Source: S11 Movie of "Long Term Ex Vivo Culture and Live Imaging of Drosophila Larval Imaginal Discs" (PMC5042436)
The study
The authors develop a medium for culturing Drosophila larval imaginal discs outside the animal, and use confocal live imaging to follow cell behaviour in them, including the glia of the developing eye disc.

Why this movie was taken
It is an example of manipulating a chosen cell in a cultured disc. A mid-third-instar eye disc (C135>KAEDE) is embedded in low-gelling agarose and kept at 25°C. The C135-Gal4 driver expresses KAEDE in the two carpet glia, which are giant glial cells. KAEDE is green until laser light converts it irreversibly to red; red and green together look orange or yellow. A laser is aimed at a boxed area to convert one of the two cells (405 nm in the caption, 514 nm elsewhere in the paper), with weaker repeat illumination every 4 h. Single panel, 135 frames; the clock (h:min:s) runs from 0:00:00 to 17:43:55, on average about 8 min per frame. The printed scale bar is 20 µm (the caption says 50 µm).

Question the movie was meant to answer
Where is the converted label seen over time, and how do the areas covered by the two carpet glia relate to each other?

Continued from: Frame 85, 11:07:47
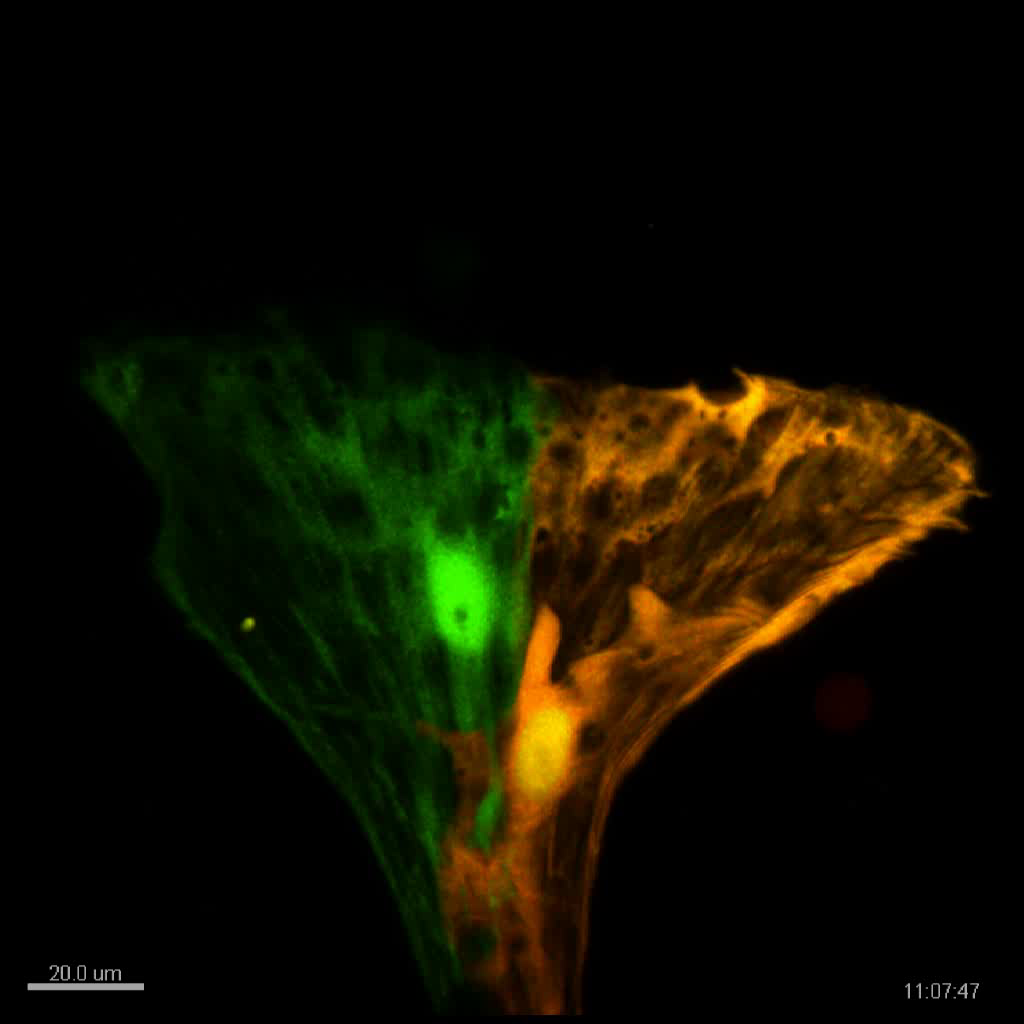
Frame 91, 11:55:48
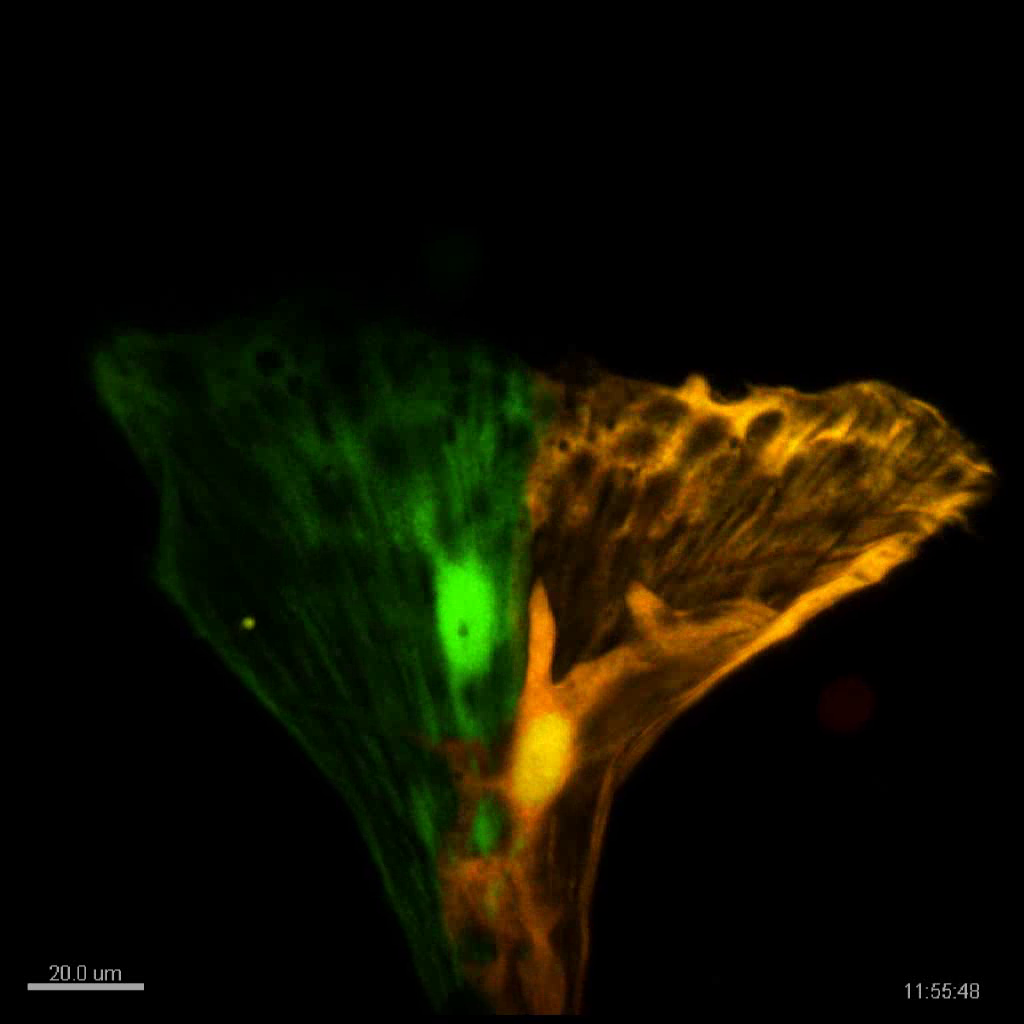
The converted carpet cell repairs its front edge while redistributing cytoplasm behind it. The thick-rimmed notch seen at 11:07 fills within about 25 min, so it was a brief local retraction; a smaller dent forms there by 11:47. Thick cytoplasm gathers into a front net around larger oval dark patches, leaving a thinner zone with parallel streaks behind, perhaps aligned cytoskeleton. The outer tip advances about 3 µm.

The projection from its cell body along the midline lengthens about 5 µm and narrows to a point, while its nucleus barely moves, so cytoplasm can be drawn forward without the nucleus.

The neighbour's nucleus reverses, drifting 2–3 µm stalkward as its bright body lengthens and narrows. Its sheet margins do not follow, which suggests a changed balance of forces on the nucleus rather than disc drift.

The midline border holds and converted label still does not fill the neighbour. Behind the neighbour's nucleus, the converted sheet breaks into thin bridges around the unconverted streak, so its widening was temporary.

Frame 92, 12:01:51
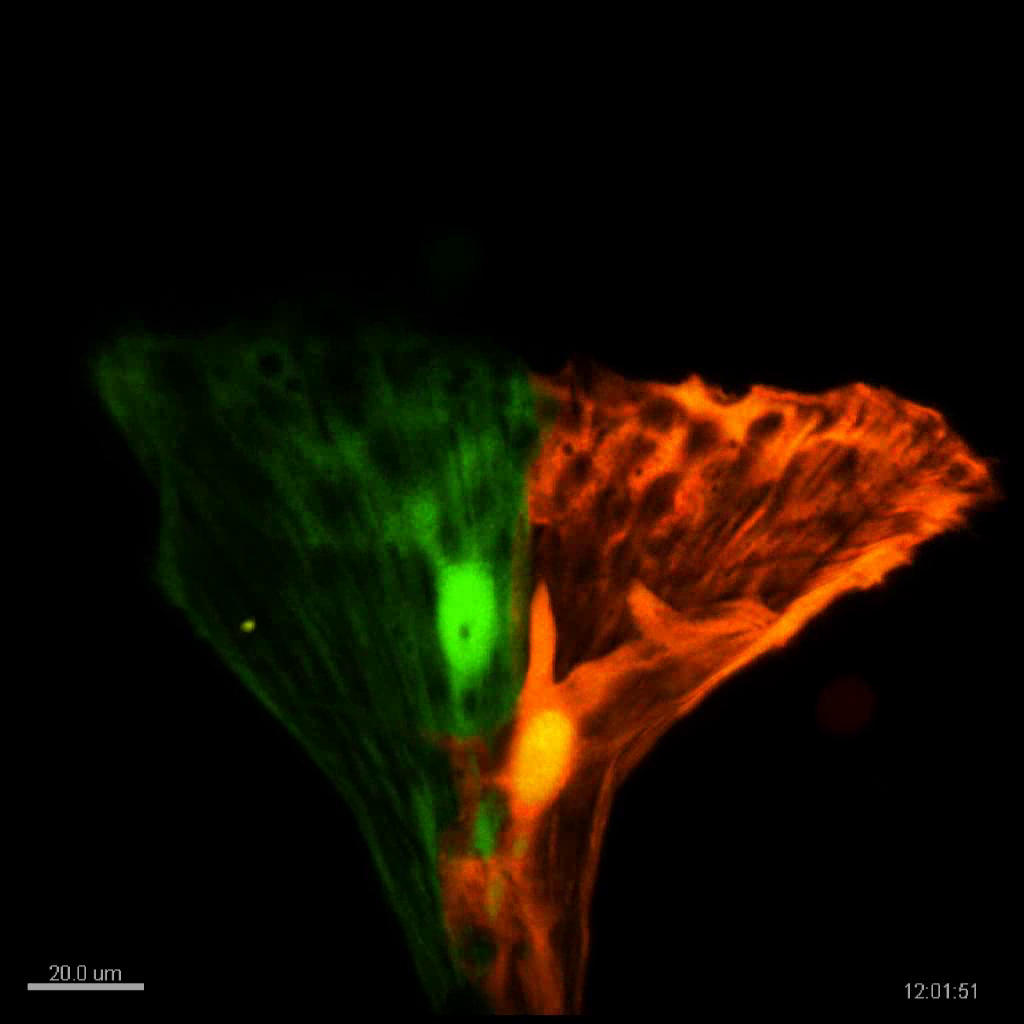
The converted carpet cell receives another dose of converted KAEDE, about four hours after the last, in line with the scheduled repeat illumination. Within six minutes its cytoplasm shifts strongly toward converted signal, from the stalk-side lobe to the front net and outer tip. Such speed fits diffusion through one continuous cytoplasm. Its nucleus keeps much more unconverted signal, again suggesting slow entry of the tetramer.

The neighbour gains only a slight, even trace of converted signal at the same moment. The trace rises in the neighbour's nucleus too, with no delay, so stray laser light is more likely than protein crossing between the cells. Behind the neighbour's nucleus, the thin bridges gain converted label while the streak between them does not. The bridges therefore probably belong to the converted cell and the streak to its neighbour, supporting interleaving or overlap there.

Shape changes little: both nuclei, the midline border and the pointed projection hold, while the front net shifts slightly and the outer side margin becomes more scalloped. The sheet's brightening mainly reports new photoconversion, not growth.

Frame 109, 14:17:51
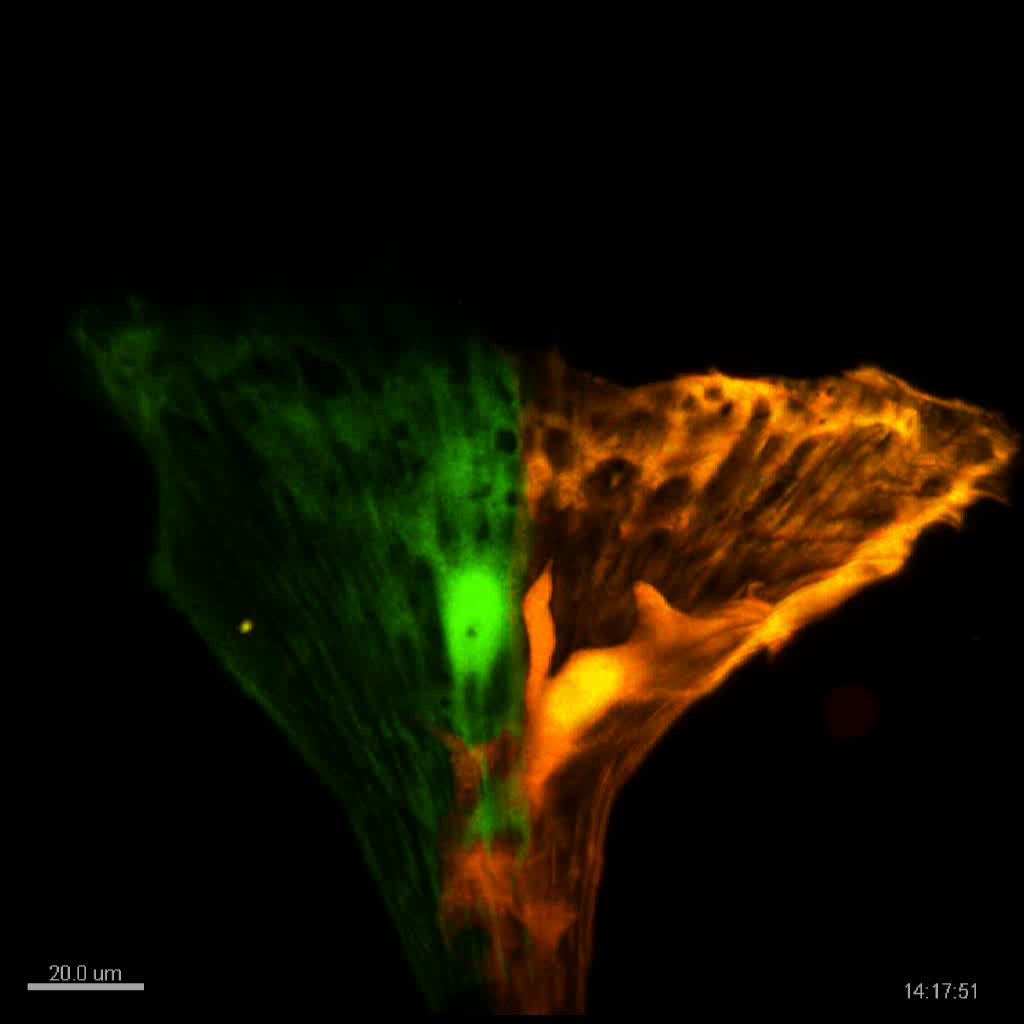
The converted carpet cell's nucleus sets off toward the front, ending a long near-standstill. It barely moves until about 12:50, then creeps forward and accelerates after 13:30, covering roughly 13 µm in total. It elongates and tilts into the oblique cytoplasmic ridge, passing beside the midline projection, which bends and lengthens slightly. The projection therefore did not set the nucleus's route. Cytoplasm tapers behind the nucleus and thins toward the stalk, as if the cell body were moving with it; motors acting along ridge-aligned microtubules, or actomyosin pushing from behind, are possible causes. The neighbour's nucleus stays put and its body shortens and widens, again showing independent positioning.

At the front, the converted cell's dent deepens into a thick-rimmed notch by 12:25 and fills by about 13:53, repeating the earlier cycle of retraction and repair. The outer tip gains several micrometres, with spikes. At the midline front the converted cell now wins back the corner it had lost: the border moves about 5 µm toward the neighbour and the wedge of mixed signal disappears, while farther back it shifts only slightly. The neighbour does not fill with converted label, and the converted cell regains unconverted signal, consistent with continued KAEDE synthesis.

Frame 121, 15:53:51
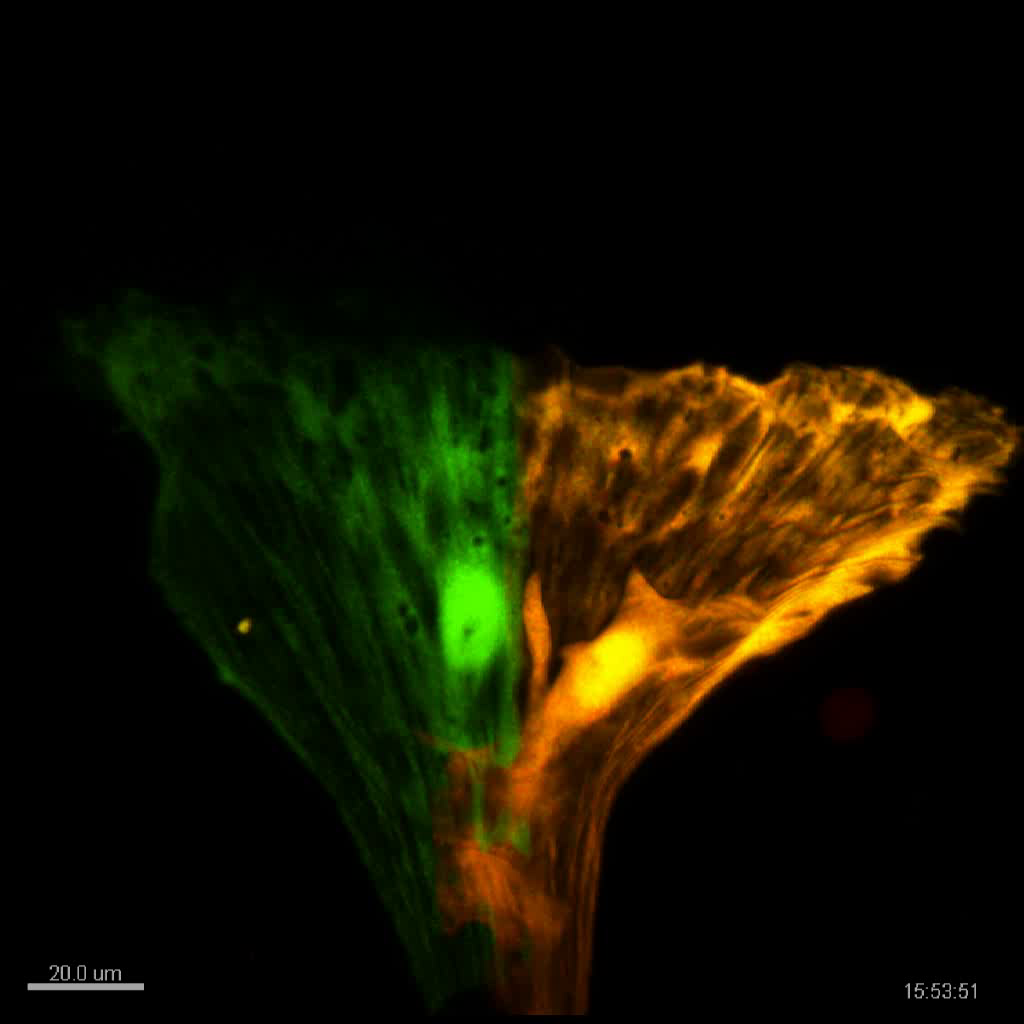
The converted carpet cell's nucleus continues its frontward run, slows to a stop and then slips back. It travels another 8 µm or so up the oblique ridge by about 15:21, then retreats 2–3 µm by 15:53. This resembles the neighbour's earlier reversal, so each nucleus is probably held by opposing forces rather than carried along one-way. The midline projection narrows and shortens slightly as the body moves past it, so cytoplasm may be draining back.

Around the nucleus, the thick outer margin separates into strands with dark windows between them. At the front, rounded dark patches give way to slits and cords aligned with the sheet's streaks, suggesting cytoplasm reorganizing along cytoskeletal tracts or under tension. The front edge becomes more scalloped.

The neighbour's nucleus barely shifts, but small, sharp-edged dark spots appear around its body, possibly vacuoles. An unconverted strip extends stalkward beside the border, which otherwise holds. The converted cell regains more unconverted KAEDE, while the neighbour still shows no sign of filling with converted label.

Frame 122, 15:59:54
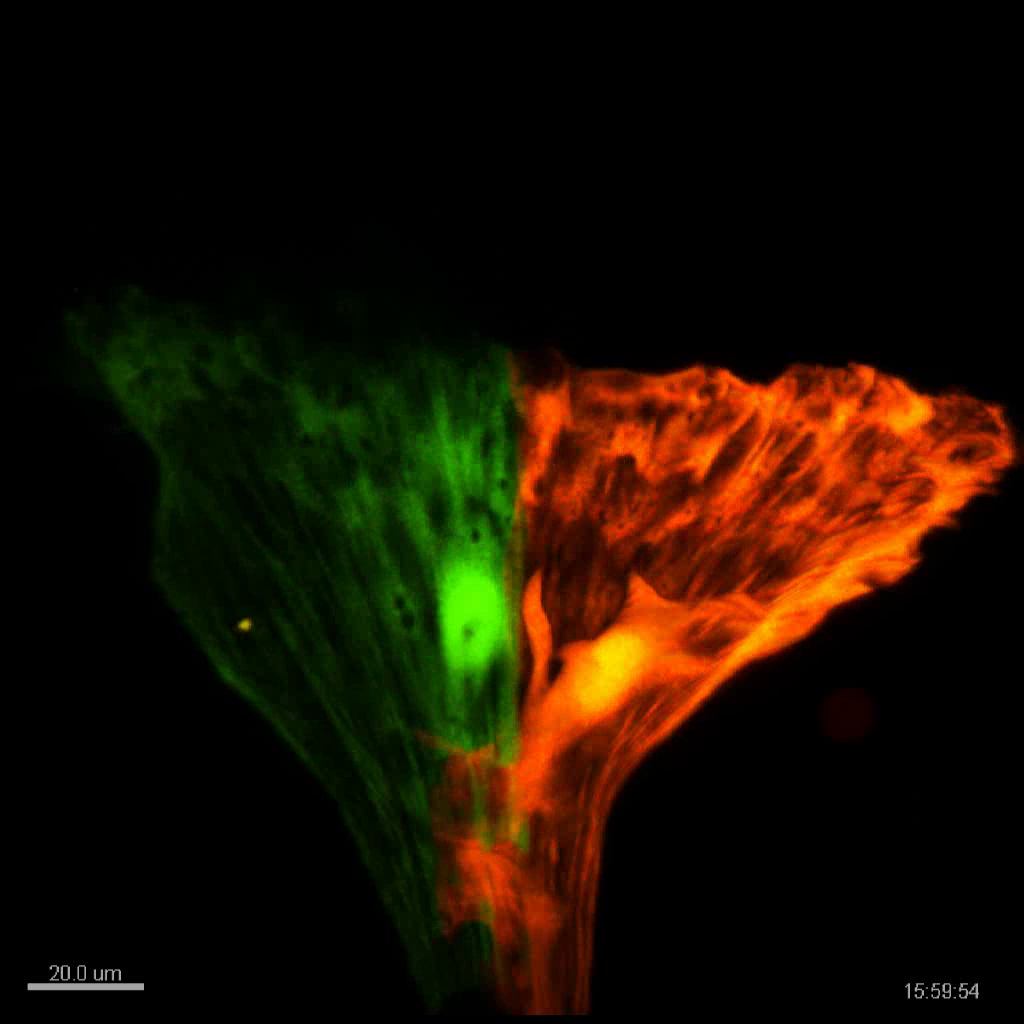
The converted carpet cell receives another dose of converted KAEDE, again four hours after the last and matching the scheduled repeat illumination. Within six minutes its whole cytoplasm, from the stalk-side lobe to the front edge and outer tip, shifts toward converted signal, so the cytoplasm is still one connected compartment after the nuclear run and the reshaping of the sheet. The nucleus shifts less and keeps more unconverted signal, again fitting slow entry of the tetramer.

The neighbour again gains only a slight, even trace of converted signal, in nucleus and sheet alike, which fits stray laser light. It does not fill, so separation of the two cytoplasms appears to last at least 16 h. Behind its nucleus, the thin transverse arc gains converted label while unconverted streaks persist, supporting continued overlap or interleaving there. A narrow mixed line along the border beside that nucleus may be a slight overlap of the two edges.

Both nuclei hold position. In the converted sheet, a small dark spot widens into an irregular thin area and a dark window opens in the outer tip, probably local cytoplasmic thinning.

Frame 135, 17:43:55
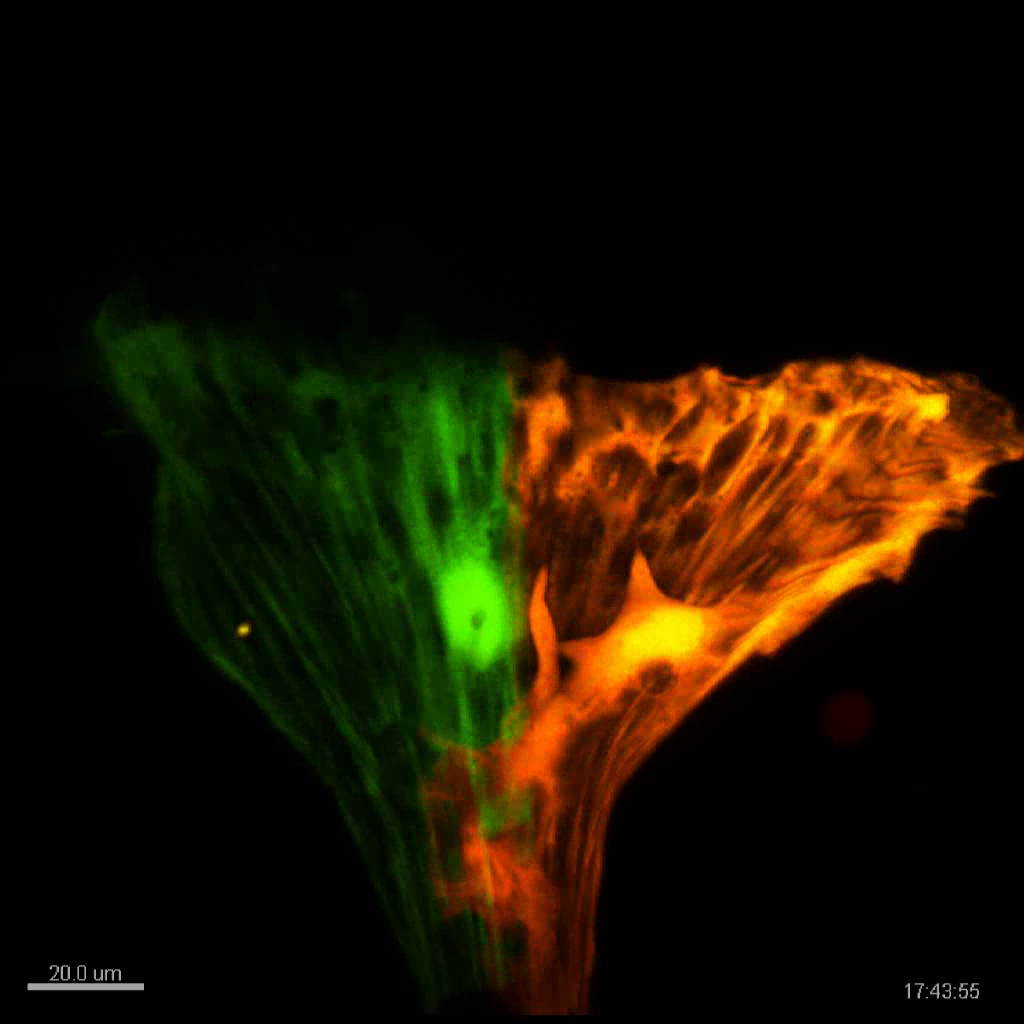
The converted carpet cell's nucleus resumes its journey, moving about 10 µm toward the outer margin and front. It elongates along its route, and the cytoplasm above it draws into a sharper spike, as if under tension. Beside the nucleus, a dark area rounds into a disc about 7 µm wide by 17:27, then partly refills. It could be a vacuole, a gap closing between strands, or a hidden cell indenting the sheet.

At the front, cytoplasm gathers into cords and rims around larger dark windows; the outer tip runs out of the imaged field, so its advance cannot be judged. The neighbour's nucleus stays put and the small spots beside its body fade, so they were transient. Converted cytoplasm regains unconverted signal, consistent with continued KAEDE synthesis.

After nearly 18 h, converted label still does not fill the neighbour, which carries only a faint, even trace, about 4% of the converted sheet's displayed signal. Stray or imaging light could produce that, though slow transfer cannot be excluded. The two cells tile the front along a sharp but adjustable border. Near the stalk, an unconverted patch widens amid converted label, so overlap or interleaving there keeps remodelling.

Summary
Two carpet glia share the basal eye disc surface as giant thin sheets, each with its own cytoplasm and a cell body that started near the optic stalk. At 0:00 both carry unconverted KAEDE. By 0:07 converted KAEDE fills one cell. Further doses at about 4, 8, 12 and 16 h spread through it within minutes, while new synthesis probably restores unconverted signal between doses.

The sheets remodel constantly. Front notches open and refill repeatedly between 10:27 and 13:53, and thick cytoplasm gathers into nets and cords. The converted cell's front ends roughly 5–15 µm farther forward, through spreading, disc deformation or both.

Both nuclei travel frontward independently. The neighbour's first slides about 9 µm stalkward, turns at 2 h, and ends about 37 µm ahead of its start, having stalled after 7.5 h. The converted cell's moves over 40 µm net, more than half of it after 13:30, and veers outward. Actomyosin or microtubule motors are likely, but the movie does not show which. Light exposure or culture could also affect these behaviours.

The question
Converted label stays overwhelmingly in the targeted cell for nearly 18 h, spanning its sheet from stalk to front and entering its nucleus slowly. The neighbour never fills. It carries a faint, even trace that steps up with each dose and ends near 4% of the converted sheet's displayed signal. Its nucleus gains this trace at once, which fits stray light, but a little transfer cannot be excluded. Substantial exchange of KAEDE-sized protein is unlikely; smaller molecules are untested. Toward the front, the cells tile side by side along a sharp midline border (0:07, 3:27, 17:43). The border can shift: the neighbour crosses it after 8:20, and the converted cell regains the corner gradually, fully by about 14:18. Near the stalk, converted cytoplasm reaches behind the neighbour's nucleus and mixes with unconverted streaks (3:27, 11:07, 17:43). The movie answers label location clearly, but relationship only partly: without depth information, overlap and interleaving there remain indistinguishable.

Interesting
The two nuclei move at different times and sometimes slip back (11:55, 15:53). In two other discs of this study, cultured without KAEDE conversion (S6, S10), carpet nuclei also shift about 12–33 µm, and in S10 one goes frontward while the other goes stalkward and inward. Movement therefore does not need the converting laser. Each nucleus may be held by opposing forces within its own cell. I am confident of the movement, not the cause. Imaging nuclear and microtubule markers, while disrupting dynein, LINC proteins or myosin, would test this.

The cells tile at the front but intermingle near the stalk. In brain subperineurial glia, tiling appears to follow from cell junctions, and cells without them interdigitate (PMC8891220). Perhaps junctions or contact repulsion limit overlap only at the front here. The pattern is clear, the mechanism a guess. Two-colour clones with z-stacks, a septate junction marker and junction gene knockdown could test it.

Dark windows repeatedly open, round up and close in the converted sheet, including a 7 µm disc at 17:27. They could be vacuoles, thin areas, gaps or cells indenting the sheet; small glial nuclei of roughly 5 µm crowd this region in S10. I am sure they are transient, but unsure what they are. A membrane marker with separately labelled perineurial glia, followed by electron microscopy, could distinguish these.

